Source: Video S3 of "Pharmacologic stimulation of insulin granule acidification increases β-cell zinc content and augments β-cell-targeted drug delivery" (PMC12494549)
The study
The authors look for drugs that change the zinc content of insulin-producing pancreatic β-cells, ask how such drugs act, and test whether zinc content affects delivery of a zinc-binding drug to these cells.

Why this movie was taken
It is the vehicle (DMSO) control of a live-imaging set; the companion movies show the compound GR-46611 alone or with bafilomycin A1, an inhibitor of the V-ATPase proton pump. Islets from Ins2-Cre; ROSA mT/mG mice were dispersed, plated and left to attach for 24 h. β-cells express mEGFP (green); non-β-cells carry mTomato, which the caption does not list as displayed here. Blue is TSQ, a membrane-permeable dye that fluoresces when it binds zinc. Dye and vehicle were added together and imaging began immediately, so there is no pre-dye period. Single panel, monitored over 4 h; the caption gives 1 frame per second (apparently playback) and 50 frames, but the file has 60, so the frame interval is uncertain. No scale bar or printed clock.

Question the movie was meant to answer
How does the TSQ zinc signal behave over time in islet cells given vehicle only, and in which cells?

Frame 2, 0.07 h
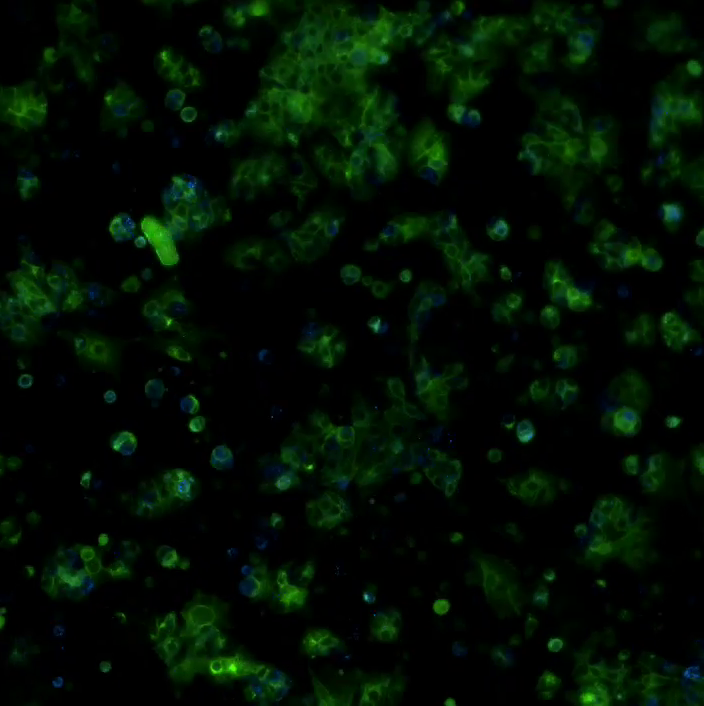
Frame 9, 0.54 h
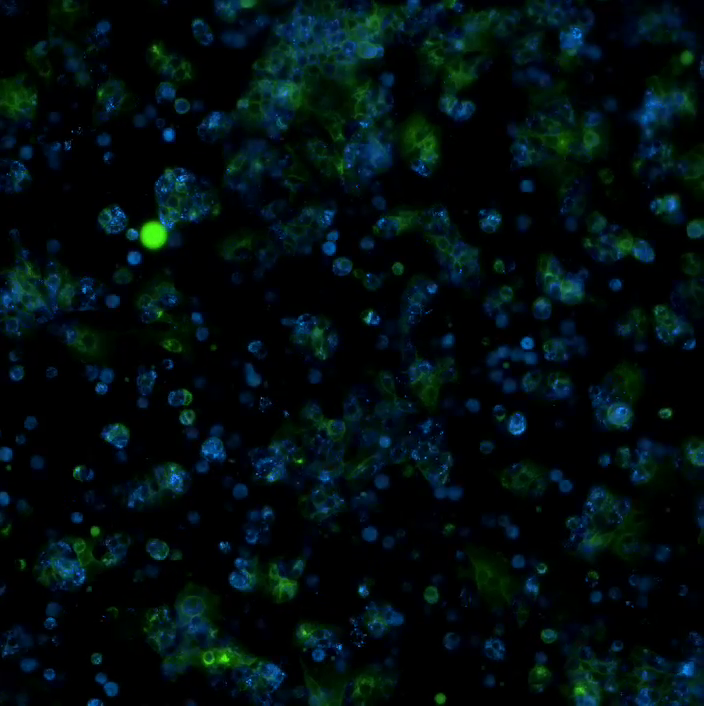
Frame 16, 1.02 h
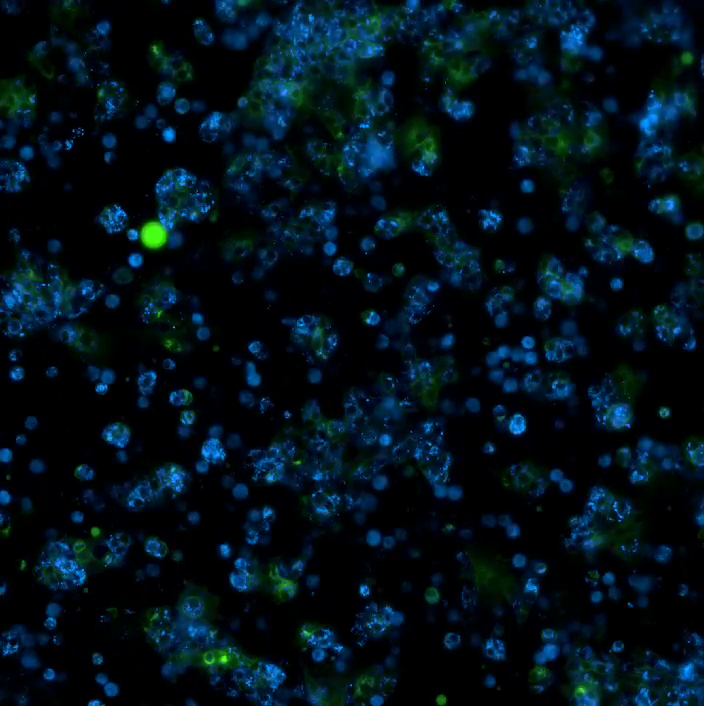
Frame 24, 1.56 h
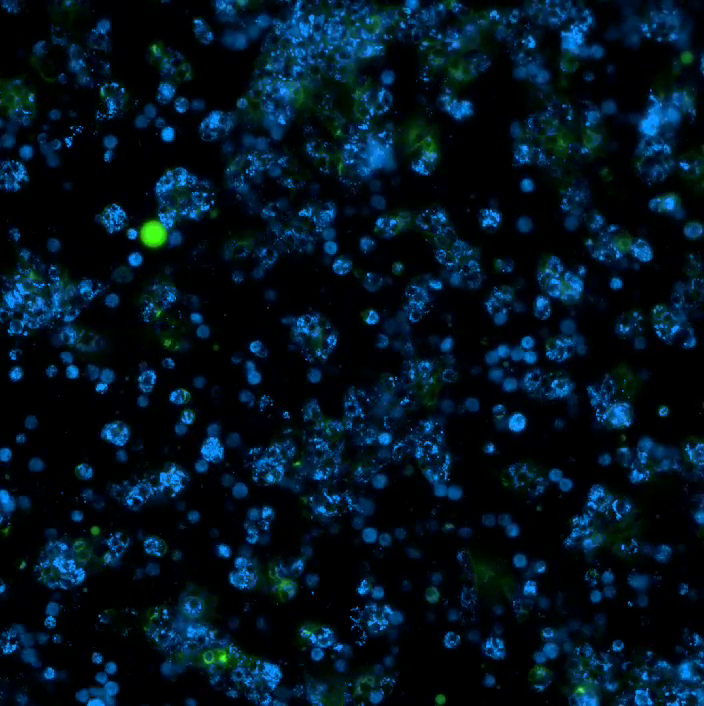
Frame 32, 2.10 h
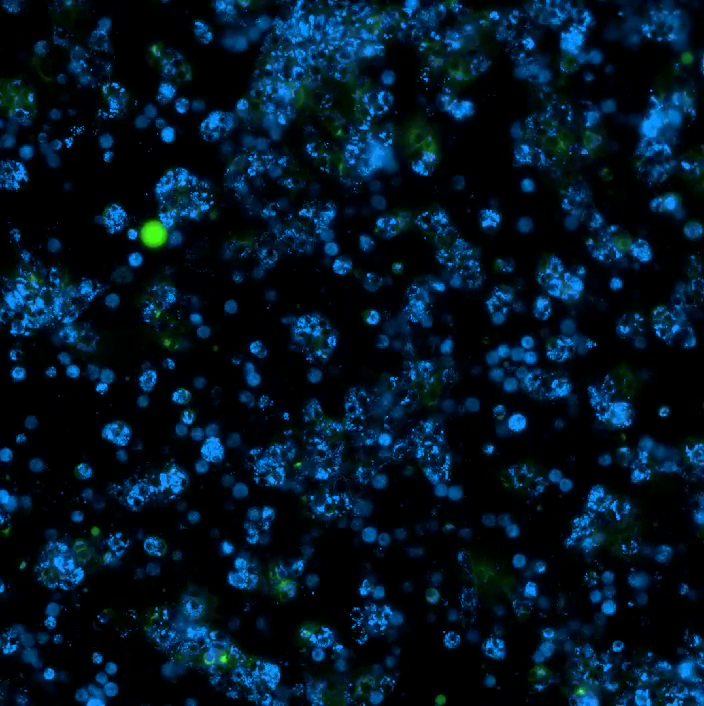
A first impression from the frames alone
Two TSQ loading classes: fast, diffuse small round cells and slow, vesicular clustered cells. Frames: the small round cells are nearly dark at 0.07 h. They overtake the average clustered cell by about 0.34 h and are almost flat from about 1.6 to 2.1 h, while the clusters' specks keep brightening. They are similar in size, evenly filled and show no clear dark nucleus. Established: TSQ can fluoresce with protein-bound zinc, and red blood cells hold much zinc in carbonic anhydrase. Inference: TSQ may report two zinc pools here, a protein-bound cytosolic pool in carried-over blood cells (or dying cells) and a vesicular pool in endocrine cells. A whole-field TSQ readout would then mix them, with non-β signal dominating early.

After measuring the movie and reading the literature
Small smooth cells load zinc dye sooner
In the control movie, most small, round, evenly stained objects without the β-cell label level off in zinc-dye signal sooner than most speckled islet cells, but what they are, and whether the dye in them reports a different zinc pool, is untested.

Two things cannot be tested here: what the round objects are, and which zinc lights them. There is no chelator control and no red-cell, viability or nuclear stain, and mTomato is not shown in S3. What follows is about timing only.

The movie follows zinc dye entering dispersed mouse islet cells given vehicle. The first reader saw small smooth round cells that fill fast and stop, and speckled cells that keep brightening. I aligned the frames and segmented 147 smooth round cells, 57 isolated speckled cells and the speckled clusters. Of 145 scorable round cells, 118 reach half plateau before the speckled median (frame 11 against 16), and 135 have a larger plateau share at frame 24. The difference survives matching for final brightness, splitting the field into quadrants, and counting only the rise after frame 8, once drift is over. After correcting for blue bleed, the round cells have no mEGFP. Isolated speckled cells are slow too, so clustering is not the reason.

The classes overlap (AUC 0.80), and were chosen on late texture, so they may partly cut a continuum. The crossing at frames 5-6 falls just after a 19-px shift and sharpening of loose cells; settling may explain part of that early jump.

The timing difference repeats in the GR-46611 well S4 (138 of 174) and the vehicle well S6 (107 of 124). In S1 it is not significant.

A diffuse pool that equilibrates quickly beside a slowly filling vesicular one is my preferred reading. That TSQ can light protein-bound zinc is known. Red blood cells are one candidate; dying or other detached cells fit as well.

Two results go against the first reader. In bafilomycin (S5) round cells lose 94% of peak and speckled cells 78%, unlike what a proton-pump-independent protein pool predicts. That test is confounded: elongated blue objects rise from 8 to about 25 as the signal falls, and not in S3, S4 or S6. If they are dye crystals, which is inferred, free dye would fall for all cells. Second, non-β signal does not dominate early: detected round cells hold 13% of field blue at frame 6 and 10% at the end, clusters about half. These are minimum shares, about 20% in S6.

The paper says it gates mEGFP-positive and mTomato-positive cells, and plots mean curves in Figs 4E, 4G and 5D, none showing a smooth class. It is a real but ordinary heterogeneity.

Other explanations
1. Settling or focus (about 15% as main cause). For: movement and sharpening in frames 1-4. Against: the difference remains when only the rise after frame 8 is counted, 135 of 145; round-cell edges are 3 px v 4 px. It may still cause much of the early jump.
2. Dying, leaky cells (about 25%, overlapping the best explanation). For: detached, round, diffuse. Against: nothing decisive; no viability dye in this assay, so untested.
3. Dye access or geometry of isolated cells (about 10%). Against: isolated speckled cells are slow too (half plateau frame 16). Smaller size could still give faster equilibration: round cells are about 12.7 px, speckled 14 px.
4. Selection on late smoothness (about 15%): a continuum of speck content cut in two. For: classes overlap, AUC 0.72-0.80. Against: round cells also lack mEGFP.
5. Display clipping (under 5%). Against: dim round cells (final 40-100) plateau as early.
6. Different zinc pools, tested with bafilomycin (S5): round cells keep 43, 29 and 6% of peak at frames 24, 32 and 60, speckled cells 57, 41 and 22% (63 cells each). That goes against a carbonic-anhydrase pool indifferent to V-ATPase. But elongated blue objects rise from 8 to about 25 at the same time and not in S3, S4 or S6 (visible). If these are dye crystals (inferred), the test is confounded.

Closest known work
Nearest opened: PMC10141224 (passages): TSQ at 100 µM forms Zn(TSQ)2 and ternary TSQ-Zn-protein complexes, so it is not selective for free zinc. Same dye and principle; mammary lines in plate-reader bulk. What is left as new is only the description of an unlabelled, smooth, faster-plateau class in dispersed islet cultures.
PMC12494549 (source, opened): same assay; β and non-β mean curves, no such class.
PMC13771970 (passages): a zinquin-Zn-protein complex in a purified enzyme; cites Meeusen 2011, 'TSQ ... images zinc proteins', which I did not open.
PMC10567109 (search result only): a zinc probe used to enrich human α-cells; different dye and aim.
My searches found no paper on red blood cells stained by TSQ in islet cultures; they cover titles and abstracts of open papers only.

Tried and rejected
- S1 (mTomato shown) to type the round cells: confluent field; of 30 small smooth detections 21 had mEGFP, 15 had red above threshold and 5 had neither, most lying in clusters. Not decisive.
- Bafilomycin (S5) to separate pools: both classes lose signal and needle-like objects appear. Confounded.
- Clipping: rejected by brightness bins.
- Settling as sole cause: rejected by the post-frame-8 measure.
- Early dominance of round cells: rejected by summed signal.
- Dim and bright pixels in clusters as internal compartments: masks fixed at frame 32 are biased in opposite directions; not used.
- Checks failed or lost their printout and were redone.

